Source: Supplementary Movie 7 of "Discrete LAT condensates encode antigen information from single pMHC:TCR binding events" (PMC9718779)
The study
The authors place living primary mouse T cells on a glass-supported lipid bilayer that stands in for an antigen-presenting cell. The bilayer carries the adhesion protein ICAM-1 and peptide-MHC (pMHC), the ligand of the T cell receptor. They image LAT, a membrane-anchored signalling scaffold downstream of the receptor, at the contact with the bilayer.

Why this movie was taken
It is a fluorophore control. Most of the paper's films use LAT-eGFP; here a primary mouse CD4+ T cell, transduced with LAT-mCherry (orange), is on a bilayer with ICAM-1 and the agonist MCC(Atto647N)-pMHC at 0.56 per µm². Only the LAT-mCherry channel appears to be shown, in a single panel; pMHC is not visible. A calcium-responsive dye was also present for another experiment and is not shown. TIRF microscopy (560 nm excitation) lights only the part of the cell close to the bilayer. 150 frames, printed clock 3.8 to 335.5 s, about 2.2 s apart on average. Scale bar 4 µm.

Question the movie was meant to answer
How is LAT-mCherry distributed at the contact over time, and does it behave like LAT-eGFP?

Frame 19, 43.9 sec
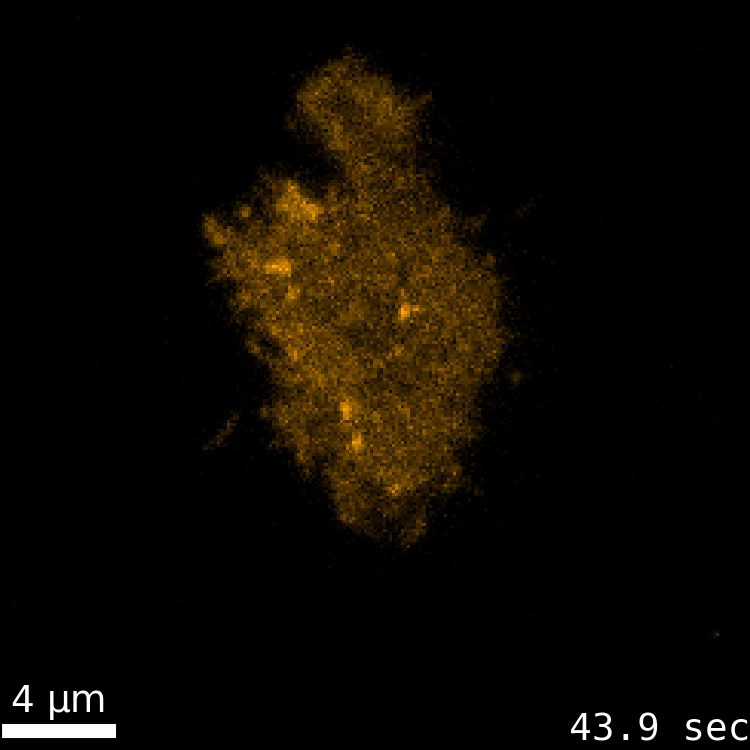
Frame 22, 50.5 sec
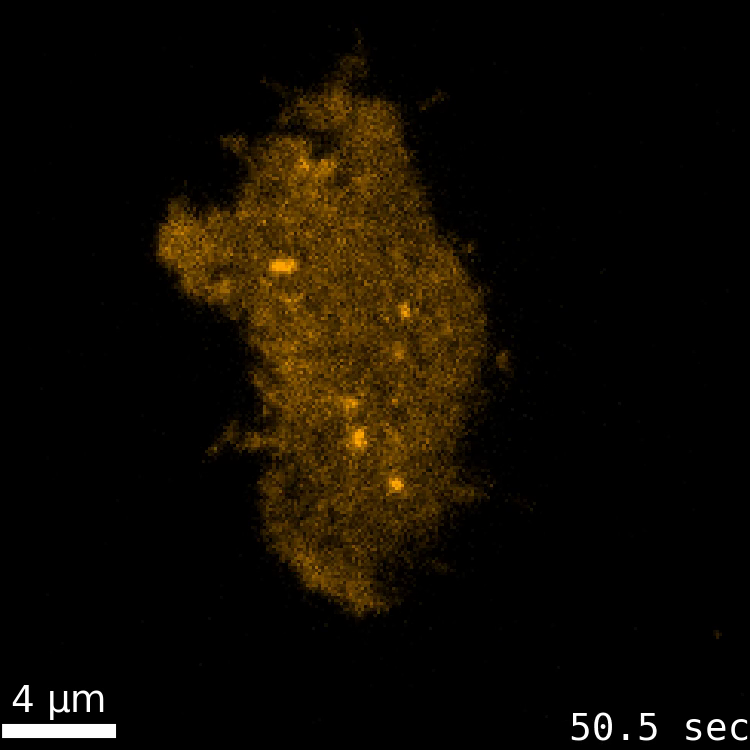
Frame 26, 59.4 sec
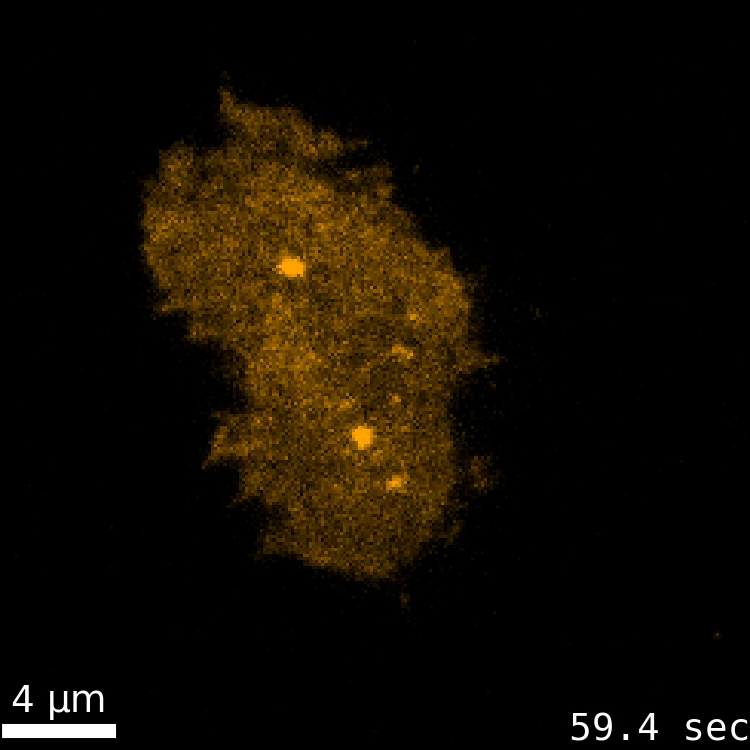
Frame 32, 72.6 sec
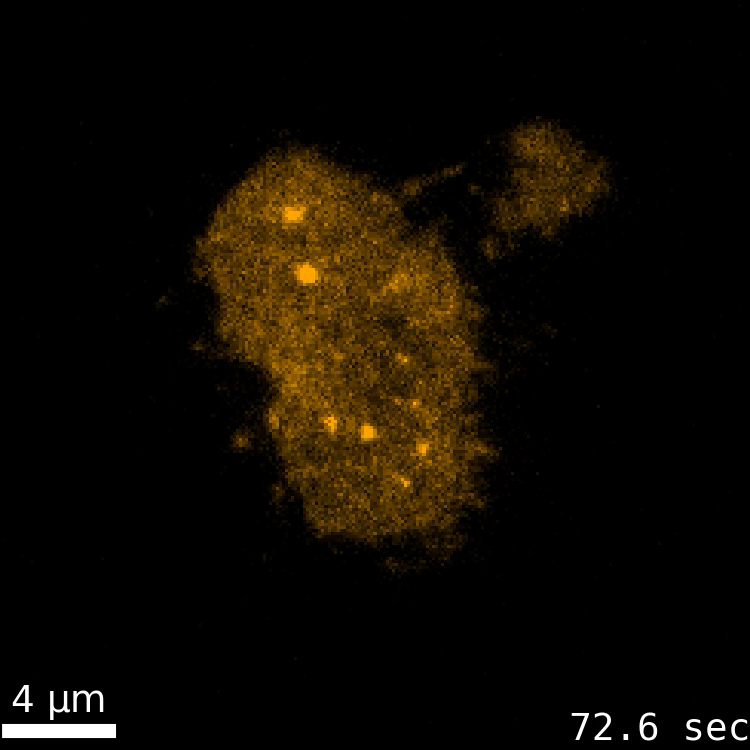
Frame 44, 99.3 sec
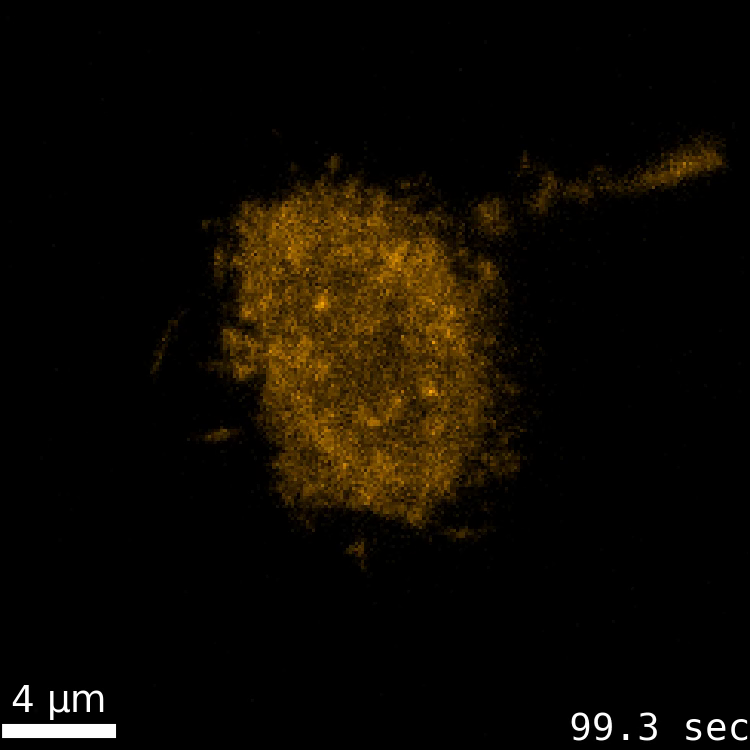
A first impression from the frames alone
Two distant LAT spots swell together, then LAT spots never become as bright again. Seen: both spots brighten and enlarge mainly between 54.9 and 57.1 s, although they lie on opposite sides of the footprint. They remain the most prominent of the movie to about 72 s and then decay. Later spots are generally weaker, while the diffuse LAT-mCherry pool stays about level by eye. Known: LAT assembly is usually treated as local to an engaged receptor. Inference: near-synchronous growth suggests a shared trigger, such as a calcium rise, released adaptors or a change in cell tension. The later weakness suggests adaptation of the cell rather than bleaching. Two independent events coinciding by chance, or a favourable early membrane height, are the main alternatives.

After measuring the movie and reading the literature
Two bright LAT spots, probably coinciding by chance
In one T cell the two largest of about 107 tracked LAT spots, some 6 µm apart, brightened in the same few seconds and no later spot matched them, but most other spots did not follow and a second cell shows no such coordination, so two separate events overlapping by chance is the likelier, though unproven, explanation.

What could not be tested comes first. The film shows neither pMHC nor calcium nor membrane height, it is one cell, and my synchrony tests lack a positive control. The cause is therefore open.

The two spots are real. A, behind the left lobe, and B, in the lower half, about 6.3 µm apart, are the two largest of about 107 tracked spots (14,353 and 14,028 against 10,035 for the next). Between 55.0 and 57.2 s A gains 28% and B 41%, while two neighbours stay flat, which speaks against a focus or lamp change. A cruder aperture shows no rise in A. No later spot reaches them: the best are 9,356 at 287 s and 9,118 at 238 s. Bleaching cannot explain this, since diffuse LAT and an immobile particle hold their brightness.

The step is less special than it looks. Both spots were already at about 70% of maximum, and clipping exaggerates the jump. A reaches a quarter of its peak some 5 s before B, peaks at 64 s against 59 s, and holds a plateau while B decays; yet their half and three-quarter rises agree within one frame.

A signal crossing the whole cell should move other spots together. Over 87 distant concurrent pairs it does not (mean correlation -0.027 +/- 0.035), and onsets are no more clustered than random ones. In Movie 5, the authors' own rings give 11 near-simultaneous onset pairs against 8.9 expected (p = 0.27), and its brightest spot comes at 291 s. Movie 3 has no early maximum, as far as its rescaled display allows.

Against my reading: A and B share two rises, the third spot C joins the first, A-B increments correlate at 0.61, and footprint area has its early maximum at the step. Chance overlap of two onsets is 10-29% only inside a busy window chosen afterwards; over the whole film it is nearer 3-4%. An average over pairs could miss one rare event. I put chance at about 70% and a cell-wide trigger at about 15%.

The source paper says condensates are generally independent and the cell is not shut off; its reviewer file rests this on no obvious correlations. Fig. 1c plots an early peak only at high antigen density. Figs 2, 3, 4 and 6 were not opened. Yi and colleagues report calcium-dependent lags inside clusters, not synchrony between them. Observation confirmed; shared trigger and adaptation not supported, and not excluded.

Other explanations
1. Cell-wide trigger (calcium, adaptors, tension), about 15%. For: the shared rises above; footprint area reaches its early maximum at frame 25 (97,119 px). Against: C and R flat at the step, no pairwise correlation on average, no excess synchrony in Movie 5. Untested: no calcium trace.
2. Height, focus or illumination change, about 5%. For: area maximum at 57 s, local background near A rises 89 to 112. Against: diffuse median 85 to 86, C and R flat, frame sharpness steady. No interference reflection to exclude a local height change.
3. Display clipping or measurement as the whole cause of the step, about 5%. For: A's step vanishes in the crude aperture. Against: B's rise survives all three methods.
4. Vesicular (VAMP7) LAT or multi-receptor clusters making A and B large, about 5%. The supplement reports VAMP7-positive LAT features after 30 s; untested here.
LATER WEAKNESS. Bleaching is excluded for this film. Adaptation is not excluded: it rests on 2 of about 107 tracks, and a small sample of the upper tail would look the same. The third spot (10,035 at 33 s) is close to late ones (9,356 at 287 s).

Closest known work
Nearest: PMC9718779 (source; opened). Same system; states independence and self-limitation; Fig. 1c plots an early peak at high antigen. Left as new: only a numerical timing check between distant spots in two cells, which agrees with the paper.
PMC6336795 (opened): Jurkat on anti-CD3; early clusters assemble with little lag, later ones with 20-40 s, calcium-dependent. Same: a cell-wide calcium effect on cluster kinetics in the first minutes. Differs: lag between proteins inside a cluster, not synchrony between clusters; calcium lengthens lags.
PMC5964120 (abstract only): membrane LAT clusters precede vesicular LAT. PMC8292983 (abstract only): Zap70-LAT feedback in clusters.
No paper on synchronous distant LAT spots surfaced in four searches; the search covers open titles and abstracts only.

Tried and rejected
Re-snapped aperture: no step in A, probably because its background annulus jumped 89 to 112 as the centre moved; replaced by smoothed-centre aperture. Increment analysis crashed on a missing frame, redone in a check. Contrast normalised to diffuse LAT saturates from clipping and ranks bright spots badly; integrated signal used instead. Movie 3 tracking unreliable because brightness is rescaled; replaced by per-frame contrast. Bleaching, repeated frames and blur: none found. The tracker recovers A, B and the fixed particle; the synchrony tests have no positive control, so their negative result is weak. Corrected from the first draft: a garbled correlation figure and an overconfident probability.

